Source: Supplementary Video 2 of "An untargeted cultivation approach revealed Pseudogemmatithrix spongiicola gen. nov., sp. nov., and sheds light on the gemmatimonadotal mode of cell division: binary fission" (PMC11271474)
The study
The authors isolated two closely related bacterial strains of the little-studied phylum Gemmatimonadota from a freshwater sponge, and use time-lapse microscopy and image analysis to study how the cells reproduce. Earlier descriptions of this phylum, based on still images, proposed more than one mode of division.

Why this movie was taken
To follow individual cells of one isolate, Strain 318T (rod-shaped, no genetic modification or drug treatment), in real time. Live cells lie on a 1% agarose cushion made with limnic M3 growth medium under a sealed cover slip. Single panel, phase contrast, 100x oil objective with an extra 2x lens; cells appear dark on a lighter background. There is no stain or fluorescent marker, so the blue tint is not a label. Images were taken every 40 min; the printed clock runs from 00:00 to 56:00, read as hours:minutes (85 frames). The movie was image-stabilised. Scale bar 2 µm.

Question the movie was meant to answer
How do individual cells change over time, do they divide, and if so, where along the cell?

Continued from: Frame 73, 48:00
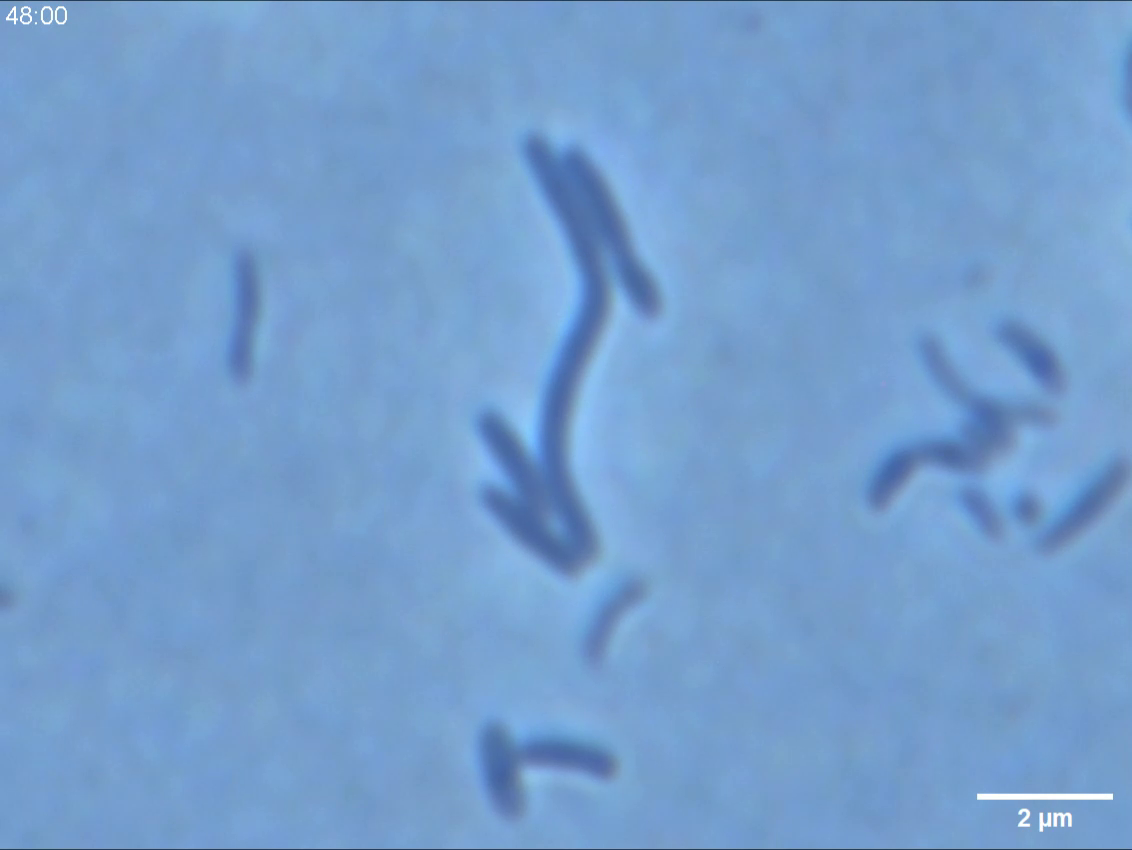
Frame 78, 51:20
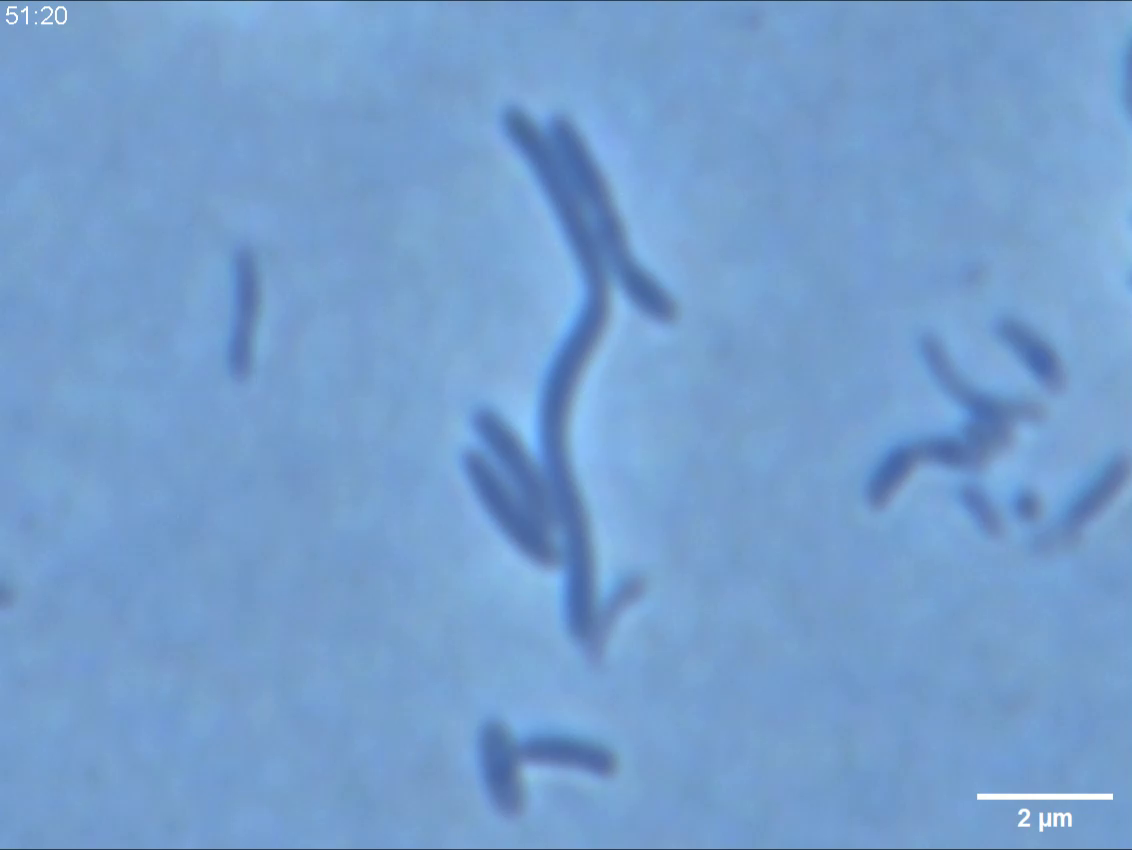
The long cell keeps elongating without dividing, from about 6.5 to roughly 8 µm at nearly constant width and without a clear constriction. This implies doubling in about 10 h, so envelope growth is outrunning septation. Such a cell may contain several chromosome copies, but DNA is unseen here.

Its formerly stationary lower end now advances about 1.2 µm, mostly before 50:00, then slows as it reaches an unrelated curved cell that hardly moves. The upper end advances about 0.5 µm, mostly later. This switch weakens the case for growth at the upper pole alone. Distributed insertion, with friction and neighbours setting which end yields, could explain it.

The latest sister pair swings from a V into near-parallel alignment between 48:00 and 48:40, probably as the elongating cell slides past and contact is released. The outer sister lengthens slightly.

The upper rod reaches about 3.2 µm, and its kink sharpens about a third of the way from its lower end, where it diverges from the long sibling it lies against. That is probably a bend, and no septum is resolved there. No bud is visible. Cells outside the lineage still show no growth; the rod at the outer edge of the crowded group kinks at one end by 49:20 and then blurs there, probably lifting out of focus.

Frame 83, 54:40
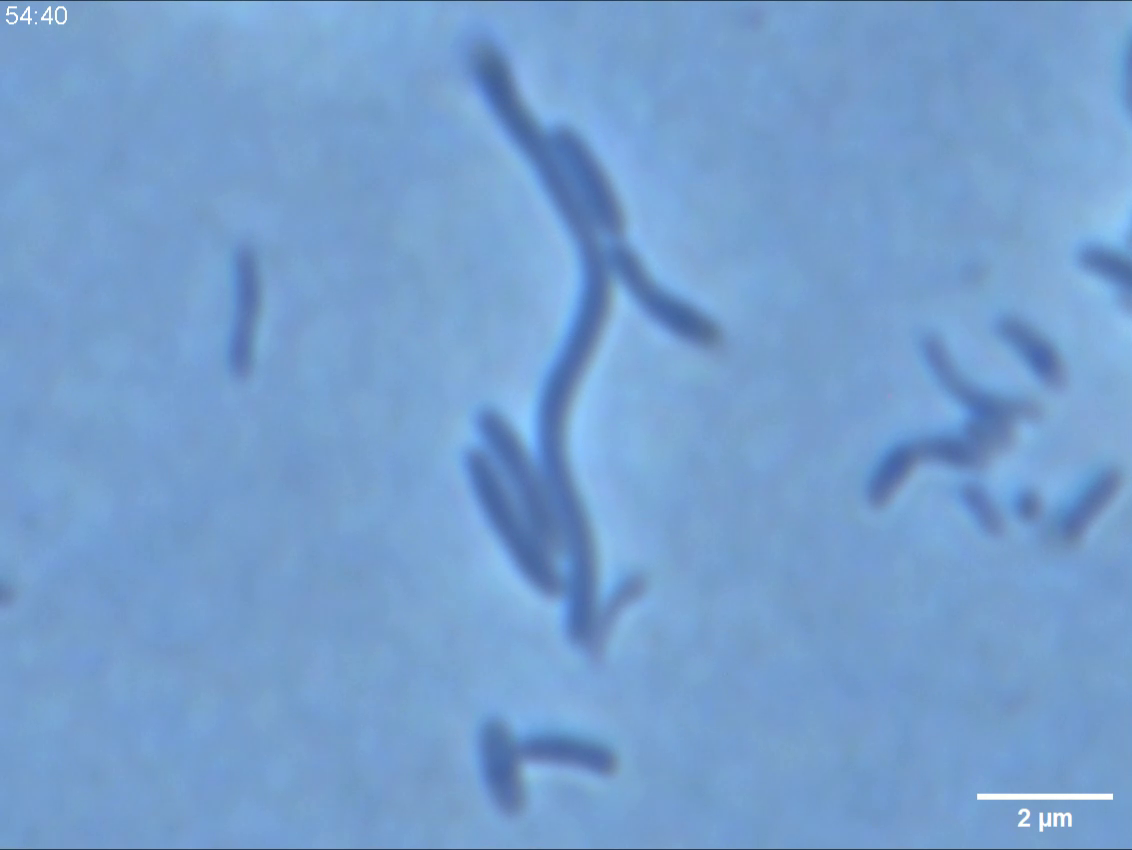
The upper rod completes division, making this the lineage's fourth. Its junction narrows by 52:40 and shows a clear gap by 53:20, leaving nearly full-width daughters of about 1.7 and 2.1 µm. This near-midcell split matches the earlier division of a short rod and again gives no sign of budding. The earlier bend persists within the longer daughter, while the septum formed closer to midcell.

The long cell reaches about 9 µm, still without a clear constriction. Its upper end supplies nearly all the gain, mostly early, while its lower end stays against the unrelated curved cell. Net elongation seems slower than before, although the upper tip blurs and may be tilting out of focus. The outer lower sister also lengthens, to about 2.3 µm.

A cell tip advances in beyond the crowded group from about 52:00, so growth probably extends beyond this lineage, although pushing could explain it. The T-shaped pair and left rod show no growth.

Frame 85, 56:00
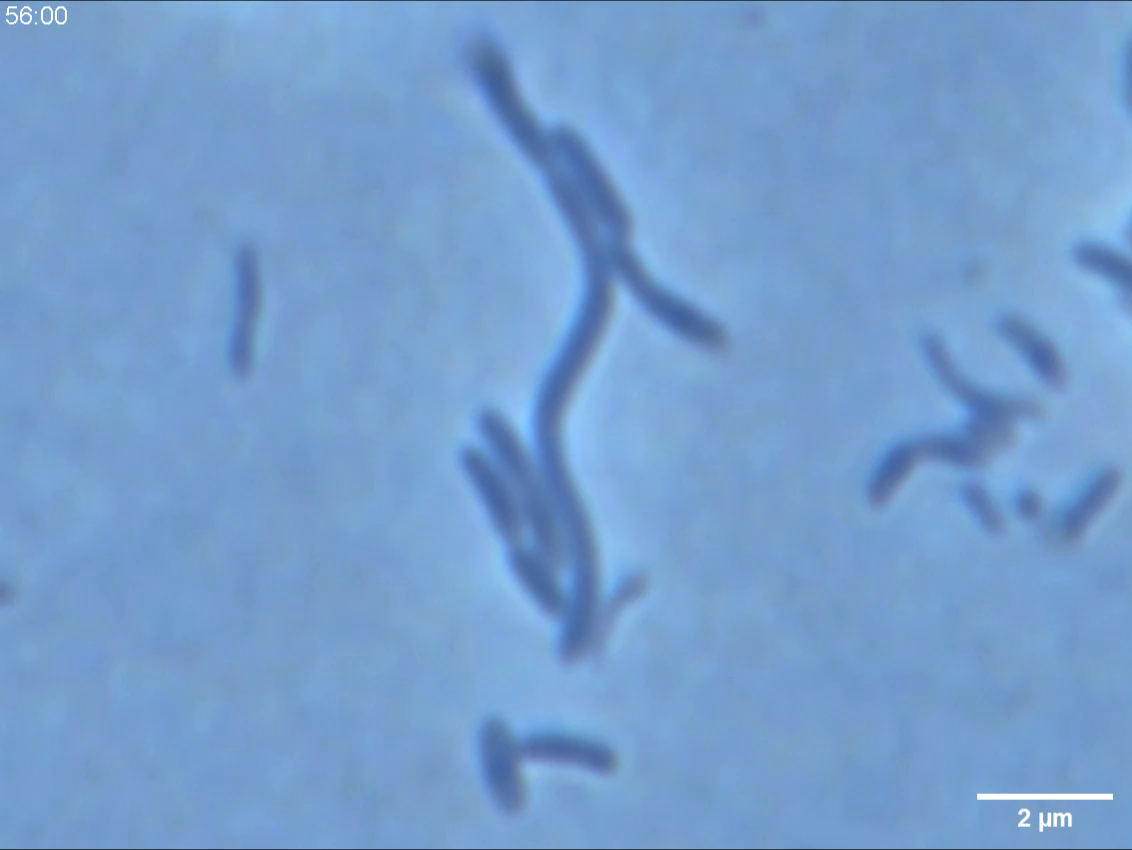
The outer lower sister appears to divide, which would be the lineage's fifth division. It lengthens slightly and narrows in its lower half by 55:20. By 56:00 a step separates nearly full-width pieces of about 1.7 and 1.2 µm, and their offset suggests that a septum has closed and the new ends are slipping past each other. As this is the final frame, complete separation cannot be confirmed. The roughly 60:40 split of a short rod weakens my suggestion that short cells divide near midcell.

The long cell probably also begins to divide at last. A notch appears at 55:20 about 1.9 µm from its upper end, roughly a fifth of its length, where the cell was smooth at 54:40, and by 56:00 the cell is about a third paler there. The notch lies beside a sibling's tip, so overlap could exaggerate it, but that sibling was there before without producing one. If it is a septum, the long cell is releasing a third terminal rod, and the founder would have seven descendants rather than six. Its lower tip slides about 0.2 µm past the unrelated curved cell.

Across the movie, growing cells divide transversely at variable positions, from near midcell to about 27% from an end, or a fifth if the last notch is a septum. This lineage shows no budding, so the small daughters here come from asymmetric septum placement.

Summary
Each growing cell adds envelope along a rod of nearly constant width and divides by a transverse septum, but growth and division are only loosely coupled. One rod founded the lineage. It shortened slightly to about 2.35 µm by 07:20, regained its 2.5 µm by 14:40, reached 3.1 µm by 22:00, then accelerated to about 5 µm at 32:00. By 33:20 it had divided roughly 27:73. The longer daughter narrowed at 40:40 and had released another terminal rod by 41:20, about 30% of its length. Shorter relatives divided nearer the middle around 44:40 and 53:20, and another probably divided about 60:40 at 56:00, giving six cells. The long cell between the first two septa reached about 9 µm before a probable septum appeared near its upper end at 55:20–56:00. Siblings slid past one another as they grew. Septation in many bacteria depends on FtsZ, but the machinery is unseen here. Most other cells did not grow: the upright member of the T-shaped pair lost about a fifth of its length, mostly before 22:00, and a rod in the crowded group abruptly became a shorter rod beside a round body.

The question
The movie answers clearly for this lineage: cells elongate, then divide transversely at variable positions, from near midcell to about 27% from an end. The divisions appear by 33:20, 40:40–41:20, 44:40–45:20 and 53:20. The side-slip at 34:40 and the V-shaped pair at 36:00 show that the first daughters are separate. The fifth, at 56:00, is probable, and a sixth may be starting in the long cell. Each daughter is nearly full width when first distinguished and no narrow bud grows out, so the unequal daughters come from off-centre septa.

For the strain the answer is partial. One lineage cannot give the frequency of each division position or exclude budding elsewhere; the relative Gemmatimonas groenlandica was described as dividing by binary fission with occasional budding [PMC7844134]. Sampling every 40 min catches only one or two stages of each constriction.

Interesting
First, the long cell made two terminal divisions, then grew to about 9 µm while relatives of 2–3 µm divided, and its next probable septum is again near an end, about 1.9 µm in. All three terminal pieces measure about 1.5 to 1.9 µm, as if septa form at a set distance from a pole rather than at a set fraction of the cell. I am confident of the first two, less of the third. Pole age or delayed chromosome segregation could explain the delay; many tracked lineages with DNA stain and tagged FtsZ could separate these.

Second, non-growing cells were not inert. The upright T-shaped cell shortened by about 20% while its partner did not, the left rod by perhaps 5%, and one group rod rounded or fragmented within 40 min. In another recording of this strain, non-growing rods collapse just as abruptly into larger round bodies. They could be starved, dormant or dying. The change in the upright cell is reasonably sure, although tilt could contribute. Viability dyes, focal stacks and transfer to fresh medium would test this.

Third, the long cell's advancing end switched: mostly the upper one before 48:00, the lower until about 50:00, then the upper again. This could reflect distributed wall growth with changing friction, or alternating growth zones. The motion is clear, the mechanism unknown. Pulse-labelling with fluorescent D-amino acids would map insertion.

